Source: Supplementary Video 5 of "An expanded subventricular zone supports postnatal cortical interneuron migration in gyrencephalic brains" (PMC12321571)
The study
The authors compare the wall of the lateral ventricle in newborn brains of several mammals, including human, pig, marmoset and mouse. They examine a cell-dense subventricular region called the Arc, which contains immature neurons, using histology, transcriptomics and live imaging.

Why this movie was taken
It is part of the live imaging of cultured 300 µm coronal brain slices from newborn (P0) piglets. An adenovirus carrying CMV-GFP was microinjected into the Arc, so infected cells are green; GFP alone does not identify cell type. One field is shown by confocal microscopy (10x objective). The white line is the Arc boundary, and the cell-dense side, on the right, is the Arc. Coloured dots (blue, green, red) mark individual labelled cells. The methods give one image every 25 min; the caption gives a span of 34 h, which does not fit 118 frames at that interval, so exact timing is unsure. The caption says the dorsal side of the Arc, but it repeats the previous video's caption and the text suggests this may be the ventral side. Scale bar 50 µm.

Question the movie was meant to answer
Do labelled cells in and around the Arc change position or shape over time, and if so, how and in what direction?

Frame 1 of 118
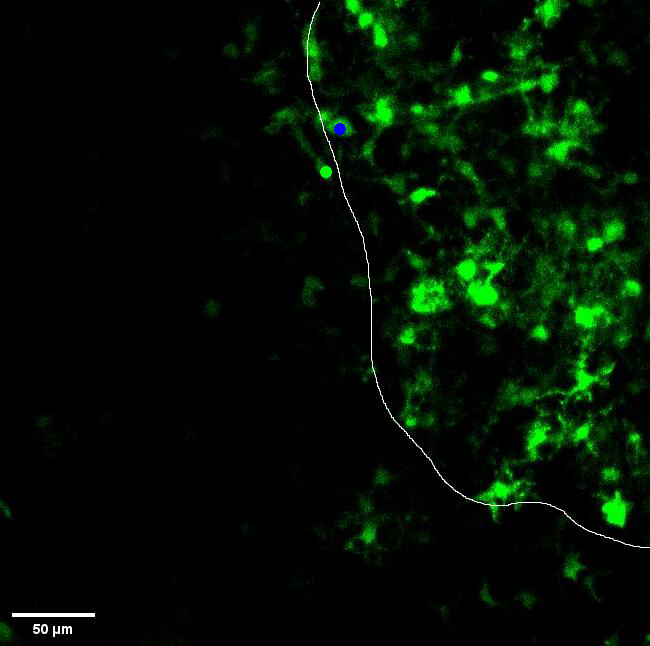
The Arc is a reservoir of immature neurons packed beneath the ventricular wall of the newborn piglet brain, bordering tissue with fewer cells. In other mammals, young neurons leave such subventricular stores by extending a leading process, then pulling the nucleus and soma forward in steps as microtubules and actomyosin drive the cell body along. In large, folded brains this migration can continue after birth, probably supplying late-arriving neurons to distant regions. The experiment asks whether cells in this living slice do the same, and whether they cross the Arc border or stay within it.

At the start, GFP-expressing cells are concentrated inside the Arc and sparse beyond it, which largely reflects where the virus was injected and so does not measure cell density or prior migration. The labelled population is mixed. Some cells are compact and rounded; others, deeper in the Arc, send out several branched processes and are probably glia, though CMV-driven GFP cannot identify them. A few near the upper border are elongated with thin processes, a shape suited to migration. The two tracked cells sit close to this border, one just inside and one just outside. A single frame shows their starting positions, but not yet whether they move.

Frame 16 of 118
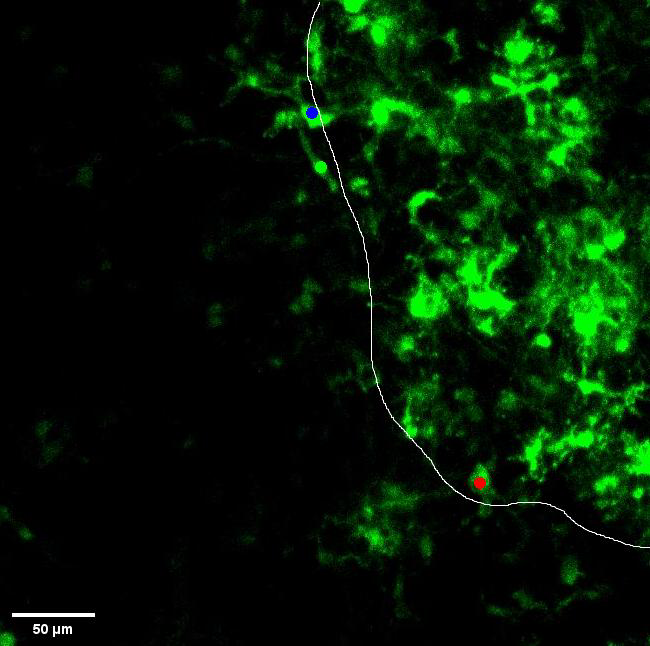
Single cells are now actively migrating toward and over the Arc border, while neighbouring cells hold their places, so slice drift cannot explain it. The blue-marked cell stays put at first, then sends a thin process past the border and its soma follows, shifting about 20 µm until it straddles the line. The red-marked cell goes farther: from a vague outline deep in the Arc it becomes a spindle whose process, apparently forked, points at the lower border. Its soma then appears some 15 µm nearer the edge from one frame to the next and slows. The whole field changes unusually strongly at that same step, so imaging probably paused there and the leap may have taken longer than it looks. Extension before soma movement still fits young neurons, in which actomyosin and microtubules move the nucleus in steps. The green-marked cell makes only small back-and-forth shifts.

Motility alone does not identify neurons. A bushy cell at the lower border stretched along it and apparently slipped out, also across that break, and another ramified cell moved deeper into the Arc; both are perhaps microglia. Brighter GFP probably reflects reporter build-up.

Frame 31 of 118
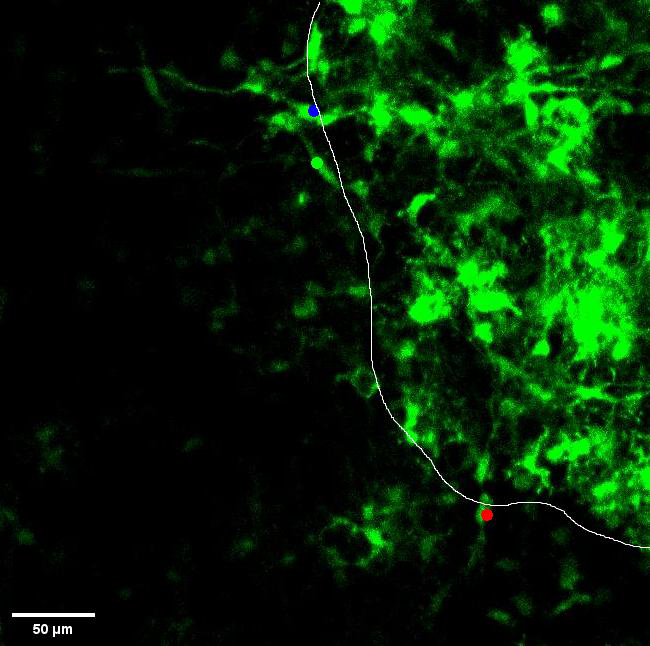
The red-marked cell probably divides at the Arc border, and the body that carries the marker is now crossing it. For most of the interval the cell crept only about 6 µm, with a process pointed outward. It then drew that process in and became a bright, compact oval for about one frame, lengthened again, pinched, and now shows as two bodies of nearly equal size, one astride the line and one still inside. Rounding followed by an even split is what mitosis looks like, though a neighbour hidden behind it could also have come apart. In the rodent rostral migratory stream, young neurons can divide while migrating (PMC8583928), so division would not rule out a neuronal lineage. Neighbouring Arc cells stayed put, so the separation is not drift. The outer body already has a thin process reaching into the sparser tissue, so it seems to resume migration at once.

The blue-marked cell stalls astride the border, and the green-marked one still only shifts back and forth. Near them, a long, thin process becomes visible more than 50 µm beyond the Arc, and a spindle-shaped cell appears beside it; it may have come from another depth, so its origin is unknown.

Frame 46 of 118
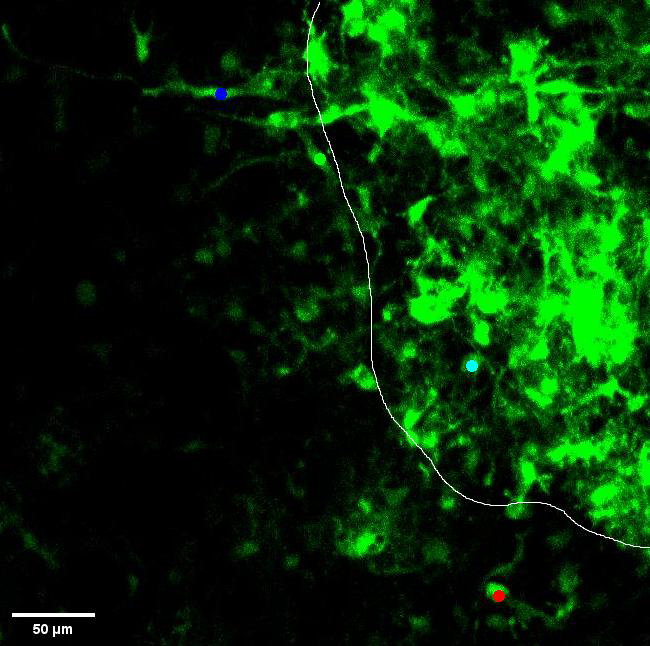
Two labelled cells now travel well beyond the Arc, each about 50 µm outward, so crossing its border was not the end of their journey. The blue-marked cell ends its stall with a rapid run of some 45–50 µm, pauses, then advances again with a long, thin process ahead of it. Its first step joins a swelling already visible along that strand, so a mix-up of neighbouring cells remains possible. The red-marked cell moves in smaller, uneven steps; its soma draws a tapered trailing process behind it, then becomes rounder and slows, perhaps to choose a new direction, as processes curve nearby.

The other body from the apparent division goes the opposite way. It moves roughly 40 µm deeper into the Arc behind a process pointing inward, so it was not the red-marked cell's trailing end, and sisters need not share a route. The spindle beyond the upper border slides roughly 20 µm along the Arc rather than away, led by a forked process. A newly marked cell emerges from beside a stationary one and heads toward the lower border. Direction is therefore probably set cell by cell, through local guidance; the green-marked cell still stays put.

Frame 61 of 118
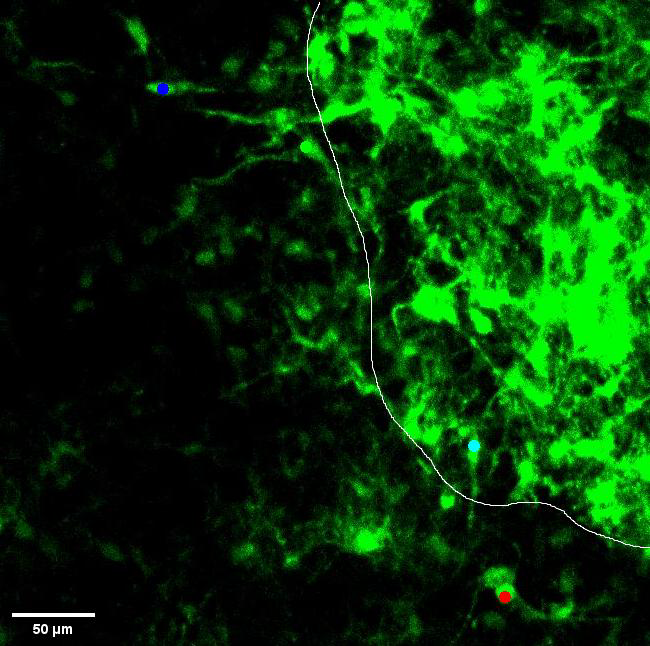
The newly marked cell now moves in two advances of about 20–25 µm inside the Arc, covering nearly 50 µm toward the lower border with a long halt between them. Much of the first advance falls on another break in the recording and may have been slower than it looks; the second does not, and takes two frames. During the halt a thin process grows ahead and already crosses the border while the soma waits about 50 µm behind. Exploration therefore comes first, and the nucleus probably follows once the process is anchored.

Outside the Arc, the blue-marked cell runs on by about 35 µm, slows and stops. Its long leading process is no longer visible while a tapered trailing one remains, so it is perhaps rebuilding its front. The red-marked cell has stalled, and a second GFP-positive body moves out to lie against it. This body started from a different part of the border, about 20 µm from where the red-marked cell crossed, and followed its own curved process, laid down earlier and ending beside that cell. It therefore did not simply trail the first migrant; contact or a shared target could have drawn it there.

The green-marked cell, until now only shifting back and forth, creeps about 10 µm outward, aligned with a long curved process. Large branched cells nearby hold their places.

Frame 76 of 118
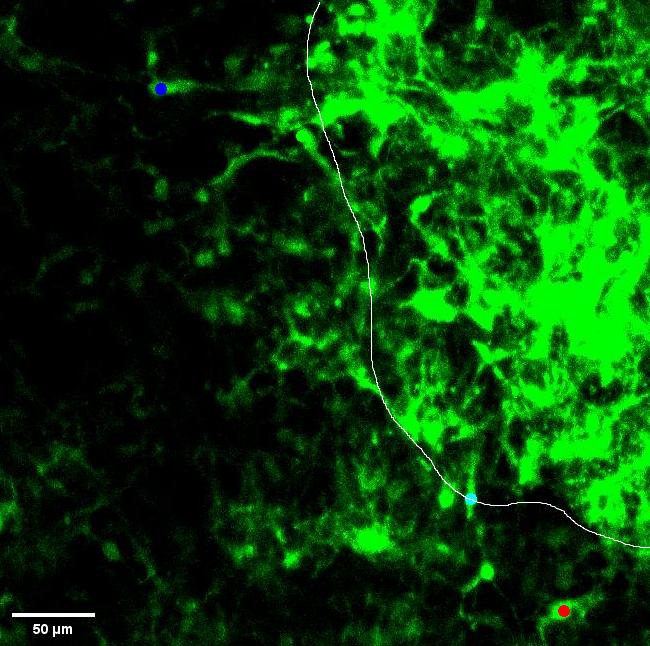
The newly marked cell now brings its soma to the border behind the process that crossed first. It travels about 40 µm in a fairly steady glide, edges just past the line, then slips back slightly and halts astride it with a trailing process still inside the Arc. The blue-marked cell stalled in the same way, so the edge may slow migrants.

Beyond the Arc, the red-marked cell ends its stall and moves about 20 µm obliquely outward as a compact body with short processes. Its track then becomes unreliable: the marker passes in its last steps to a branched cell that had stayed in place there throughout, while the compact body is no longer seen separately. The migrant has perhaps slid against that cell or changed depth, so a turn along the border is not shown. Its companion does not follow. After the two touch and part, one body rounds up, brightens and later extends a process the other way, which weakens the idea that they travel together, though contact could have hidden an exchange of identities. It does not visibly divide despite rounding.

The blue-marked cell stays put, perhaps growing a process at right angles, though a neighbour's strand could look the same. The green-marked cell creeps only about 7 µm.

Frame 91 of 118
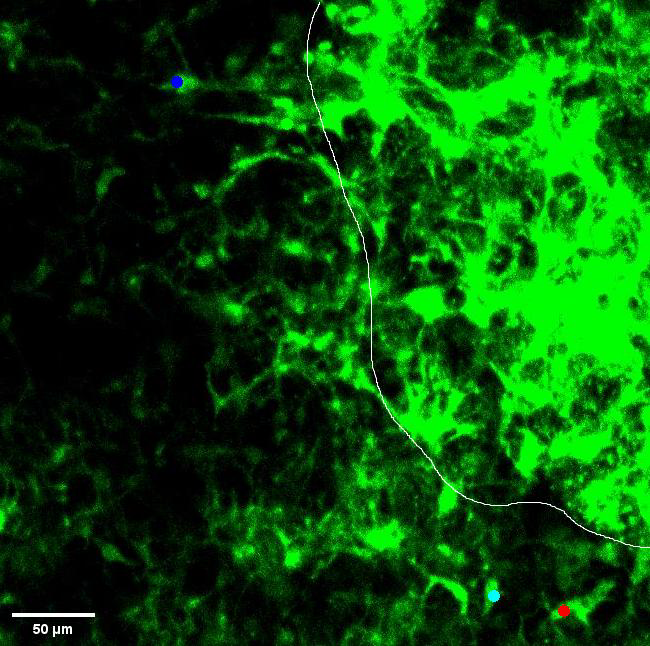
The newly marked cell breaks free of the Arc, so the border delayed it without stopping it. It waits astride the line for more than half the interval, then runs nearly 60 µm outward, and the trailing process left in the Arc disappears with it. Adhesion there probably had to let go before actomyosin could bring the rear forward.

The green-marked cell, after its long wait, separates into two. Its club-shaped body shortens and thickens, then is seen as two compact bodies about 20 µm apart. The rear one stays, narrows and merges into the curved process along the border; the marked front one moves outward and soon lies at the base of a long, thin process. This may be a second division, but no clear rounding comes first, so two overlapping cells coming apart would look the same.

The red-marked cell's former companion moves roughly 20–25 µm in the direction of the process it extended earlier, stretching and then curving as a longer process forms. Here too the process led and the soma followed. The blue-marked cell slips back about 10 µm early on and stalls, perhaps because its front lost its grip. The branched cell that now carries the red marker holds its place.

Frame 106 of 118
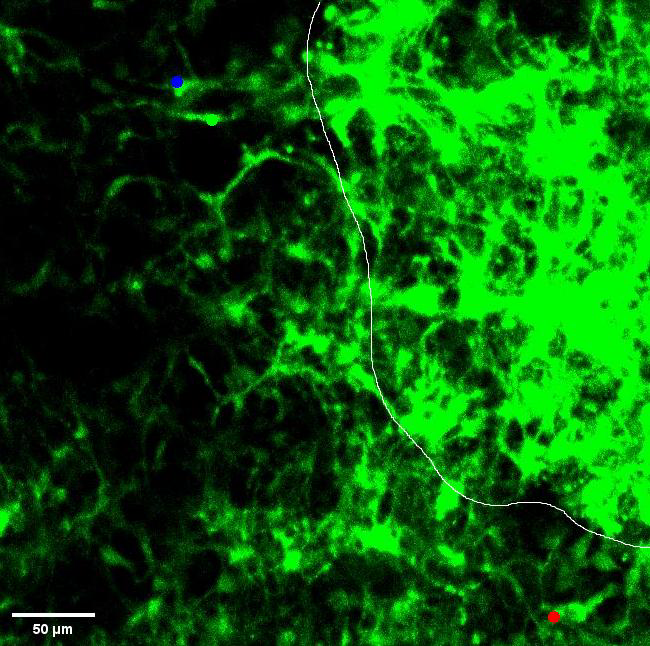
The green-marked cell finally commits to migration: the front body left by its separation travels about 45 µm away from the Arc in a burst of nearly 30 µm, a halt, then a further 13 µm or so. Its soma follows the line of a thin process already reaching ahead, and that process now extends farther still. Long waiting therefore need not mean a cell is non-migratory; probably its leading process must gain stable adhesion before nuclear movement starts, and if the separation was a division, the wait may also have been for that.

The newly marked cell advances roughly another 25 µm outward, lingers at the limit of the field and is no longer seen, so it probably travelled on or changed depth. The red-marked cell's former companion also fades from view, fate unknown.

The blue-marked cell remains stalled. The branched cell carrying the red marker barely moves, though the marker shifts about 7 µm late, so it gives no evidence of a new run. Nearer the green-marked cell, the long curved process strengthens and forks at its outer end, perhaps exploring two paths.

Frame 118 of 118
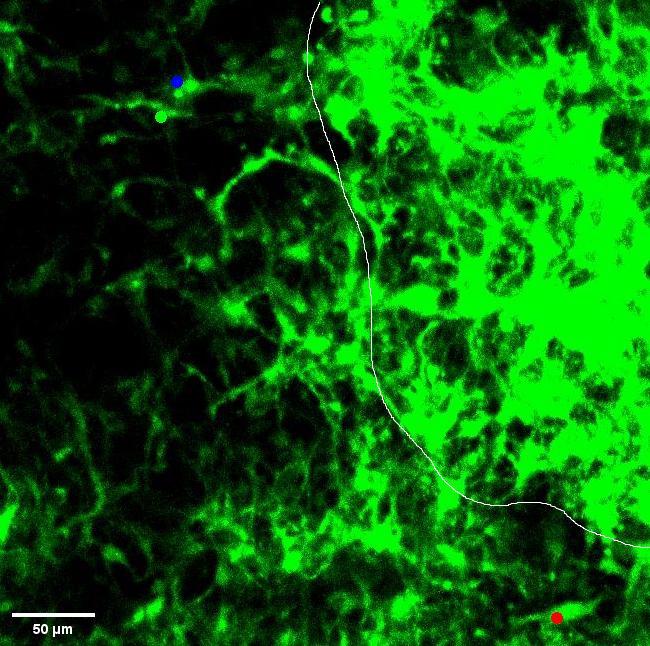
The green-marked cell keeps migrating to the end, adding about 30 µm outward and overtaking the stalled blue-marked cell. Its first sampled step is the fastest, near 10 µm, followed by a glide of about 4–5 µm per step without a full halt, behind a process that still reaches ahead. This cell can therefore switch from stepping to near-continuous advance, perhaps because its leading process is now steadily anchored.

The branched cell that took over the red marker barely shifts but draws out into a slim spindle with processes at both ends, roughly parallel to the border. It has perhaps repolarised, though no run is seen, and it is probably not the cell that left the Arc.

The curved process thickens near the Arc, while one outer fork loses its visible link and leaves a separate swelling; it may be pruning a branch, unless two cells merely overlapped earlier.

Overall, labelled cells leave the Arc individually, with long pauses, and one apparently divides at the border before its outer half moves on. Their behaviour fits migrating young neurons, perhaps some still able to divide, but GFP alone cannot prove that identity.

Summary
The newborn piglet Arc holds densely packed cells, some of which extend a process, move the soma after it in steps, and then pause. In young neurons elsewhere, traction at the leading process, actomyosin and microtubule motors drive this movement (PMC7490296); here that is inferred. At 25 min per frame the movie spans about 49 h; the caption's 34 h matches the 83 frames of the previous video and was probably carried over. Field-wide jumps, clearest before frames 13, 49 and 69, suggest imaging pauses, so times are minima and some leaps look faster than they were. By frame 31 (12.5 h) the red-marked cell had apparently divided at the border, one half crossing it and the other soon moving back inward, while the blue-marked cell straddled the line. By frame 61 (25 h) the blue-marked cell had run about 90 µm farther, and a fourth marked cell had sent a process over the border. By frame 91 (37.5 h) that cell's soma was 80–90 µm farther on, about 7 µm/h. The green-marked cell waited just outside the Arc, separated into two bodies near frame 88, and its front body ran outward to the end (frame 118, 49 h). GFP also spread and brightened; reporter build-up, process growth and arriving cells may all contribute.

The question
Partly answered: marked cells clearly change both position and shape. The blue-marked cell leaves the Arc (frames 1, 31, 61), the outer half of the red-marked cell crosses and travels on (31, 46, 61), and the fourth crosses behind its leading process (61, 76, 91). The green-marked cell starts just outside, so it shows outward migration but not exit (1, 91, 118). Net movement is outward, interrupted by stalls and a small retreat. The red-marked track ends on a cell that was already in place (from about frame 75), so its late turn along the border cannot be trusted. Cells go from compact or spindle-shaped to bipolar, and some round up. What fraction migrates is unknown, because four chosen cells cannot represent the population. Crowding, changes of depth and possible swaps weaken some paths, and GFP cannot prove that these are neurons.

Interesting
1. The blue-marked and fourth marked cells stall astride the border. Adhesion or matrix may change there, making exit a checkpoint. The red-marked cell also slows near it, but apparently to divide. Confidence is low, with two cells. Dwell times at the border could be compared with those at parallel lines drawn elsewhere, then retested after altering integrins or matrix.

2. The blue- and green-marked cells end near each other after net shifts of about 100 µm in nearly the same direction, though they ran at different times. They may share a corridor, such as a vessel, fibre or earlier cell's process. Confidence is low, as both tracks have uncertain links. Vessel and glial labels with sparse multicolour tracing would test this.

3. The red-marked cell withdraws its process, rounds up and splits into two bodies of nearly equal size that move apart in opposite directions (frames 28–40). Young neurons in the rodent rostral migratory stream can divide while migrating (PMC8583928), so Arc cells may leave as dividing precursors; glia or microglia could divide too. Confidence is moderate that this is a division, low for the cell's identity, and lower still for the green-marked cell's similar separation. A nuclear histone reporter with doublecortin, then staining of both daughters, would test it.

